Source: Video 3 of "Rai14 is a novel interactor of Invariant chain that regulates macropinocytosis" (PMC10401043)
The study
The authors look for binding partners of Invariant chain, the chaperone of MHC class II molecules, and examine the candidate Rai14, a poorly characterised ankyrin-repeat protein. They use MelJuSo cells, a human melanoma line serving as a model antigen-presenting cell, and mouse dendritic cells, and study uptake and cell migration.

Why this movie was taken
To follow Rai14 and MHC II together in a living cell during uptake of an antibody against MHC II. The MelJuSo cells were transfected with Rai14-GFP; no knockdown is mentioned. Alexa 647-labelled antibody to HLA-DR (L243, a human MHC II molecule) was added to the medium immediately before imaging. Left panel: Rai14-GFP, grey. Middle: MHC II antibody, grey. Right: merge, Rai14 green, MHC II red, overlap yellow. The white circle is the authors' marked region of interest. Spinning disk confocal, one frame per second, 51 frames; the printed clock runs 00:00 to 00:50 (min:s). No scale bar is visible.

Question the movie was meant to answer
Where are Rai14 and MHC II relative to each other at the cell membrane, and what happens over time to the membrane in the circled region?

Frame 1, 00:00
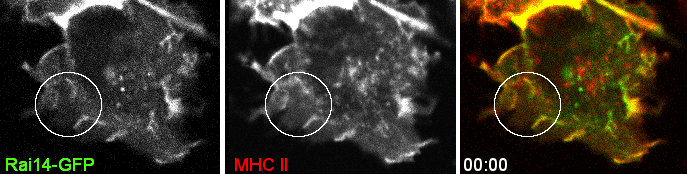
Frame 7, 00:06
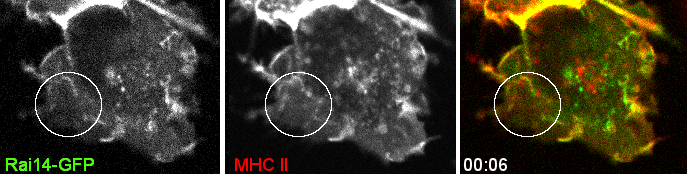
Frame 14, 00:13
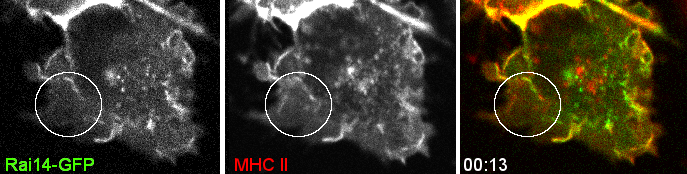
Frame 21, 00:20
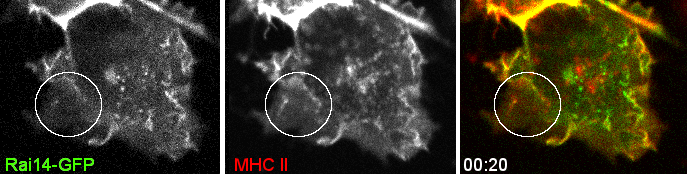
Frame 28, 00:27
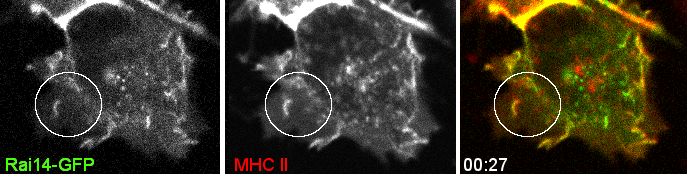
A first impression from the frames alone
A second ring lasts about as long as the circled one, then collapses in place without visible inward transport. Frames: a round dark hole lined by MHC II and Rai14 is present from about 00:05. It stays recognisable for roughly 15 s, turns triangular around 00:20 to 00:22 and is squeezed into a flat marginal line by about 00:25. Its overall size looks similar to the circled ring. Inference: in this same cell, a ring seen in one plane can persist for many seconds and still be an open or collapsing surface fold. The circled ring was followed for only about 12 s after apparent closure, so it has not outlasted this counter-example. The second ring makes an unmarked internal control for how often rings become vesicles. It could also be a cup that sealed and left the plane.

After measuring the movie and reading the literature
A second membrane ring narrows, then opens
In the one cell used to show a membrane fold closing into a drinking vesicle, one other ring-shaped outline at the opposite edge lasted about 22 seconds, narrowed to a tiny hole and then opened into a slot, with no vesicle seen moving inward; vanishing folds of this kind are already well known.

Whether the second ring was ever sealed cannot be tested: there is one optical plane and no fluid dye. What follows concerns 1 ring in 1 cell.

Cells take up fluid when surface ruffles fold into cups that seal as macropinosomes. The authors circle one such ring; the first reader noted another at the opposite margin. It is real. MHC II surrounds a dark hole at 24 of 24 angles in frames 3-23, about 22 s, and Rai14-GFP lines it. Its inner diameter, 6-9 px or about 1.3-2 um, matches the circled ring. No frames are repeated or spliced.

Its end was misdescribed. The rim loses completeness from frame 25, and at frame 28 the hole is no darker than ordinary cytoplasmic spots. From frame 29 a hole is found at the same pixel, and by frames 38-40 it opens in the plane as a slot between staggered folds. The same wall measurement correctly detects the circled C closing at frames 38-39. The outer wall is the cell edge, which converges on an inner fold while the structure drifts about 8 px inward. No bright or dark track carries a vesicle inward from the site in this plane.

I favour an unsealed marginal pocket or gap between folds (about 70%). Evidence against is substantial: the outline is closed in the plane while the ring is present, continuity across frames 25-28 is uncertain, a larger tracking filter lost the site, and the hole is brighter than open medium or a modelled void. A cup that sealed and shrank or left the plane remains possible (about 20%). The cause of narrowing and any role for Rai14 are untested.

It is a weak control for the circled ring, which is seen going from C to O on a lamella and stays closed 12-13 s with an interior brighter than its surroundings. The sound remainder is narrow: a complete outline in one plane does not by itself prove sealing. My ring census was too permissive to give a failure rate. Two loops in Video 1 look similar by eye; three 30 s movies cannot test it.

The source passages found do not discuss failed rings, and Figure 3A magnifies the other side. Supplementary Figures 1 and 2 do not address ring fate. The biology is published: PMC8203412 says many cups disappear without forming macropinosomes under normal conditions, and PMC8355319 shows apparently closed ruffles retracting under PI3K inhibition. This is a methodological caution, not a new phenomenon.

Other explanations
1. Cup that sealed and shrank or left the plane, the later hole being a different gap: about 20%. For: closed outline for 22 s; near-loss at frame 28; a separate dark spot (y51,x408) appears at frame 28, though it moves only ~3 px. Against: same-pixel reappearance, no inward track.
2. Vacuole already present and pressed against the edge: about 7%. For: hole darker than cytoplasm. Against: changes shape with the folds and opens to a slot.
3. Noise, compression, focus or splice artefact: below 3%. Against: both channels, 21 consecutive frames with a full rim. Focus drift could still contribute to narrowing; not excluded.
Within the main explanation, a true free-standing cup that aborted versus a gap between separate folds cannot be separated; the cell-edge wall and lack of a C-to-O closure favour the gap, which is the first reader's own refuting case.

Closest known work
Nearest: PMC8203412 (opened): a considerable number of circular ruffles or macropinocytic cups in macrophages under normal conditions disappear without forming macropinosomes; about 70% of photoactivated-Rac1 premacropinosomes disappear, many becoming Rab10 tubules. Same: a ring or cup disappears without a macropinosome. Differs: RAW264 macrophages, mostly optogenetic, no Rai14 or MHC II. 
PMC8355319 (opened): in 3D, ruffles that appeared closed under a PI3K inhibitor retracted without sealing. Same caution; differs by drug and cell type. 
PMC4179697 (opened): many ruffles recede soon after formation. 
PMC4689489 (opened): search words not found. 
Left as new: only that one such outline in a MelJuSo cell carried Rai14-GFP and MHC II.

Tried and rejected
Automatic ring census for a base rate: 28 tracks in MHC II, 19 in Rai14; inspection of 8 candidate sites plus the circled ring showed many are gaps between lines or puncta, or touch the drawn circle; Video 1 gave 26 or 69 tracks by threshold. Too permissive, so no failure rate is claimed. A large blob filter lost the site at frames 28-29; the small filter held it, so continuity depends on filter size. Hole darkness as an open/sealed test: an open loop read 10-24 in frames 1-6, 34 in frame 7, but is larger and at the free edge; the second hole is brighter, which does not support openness and does not settle it. The in-plane wall test found no opening before frames 38-40, also against a visibly open pocket.

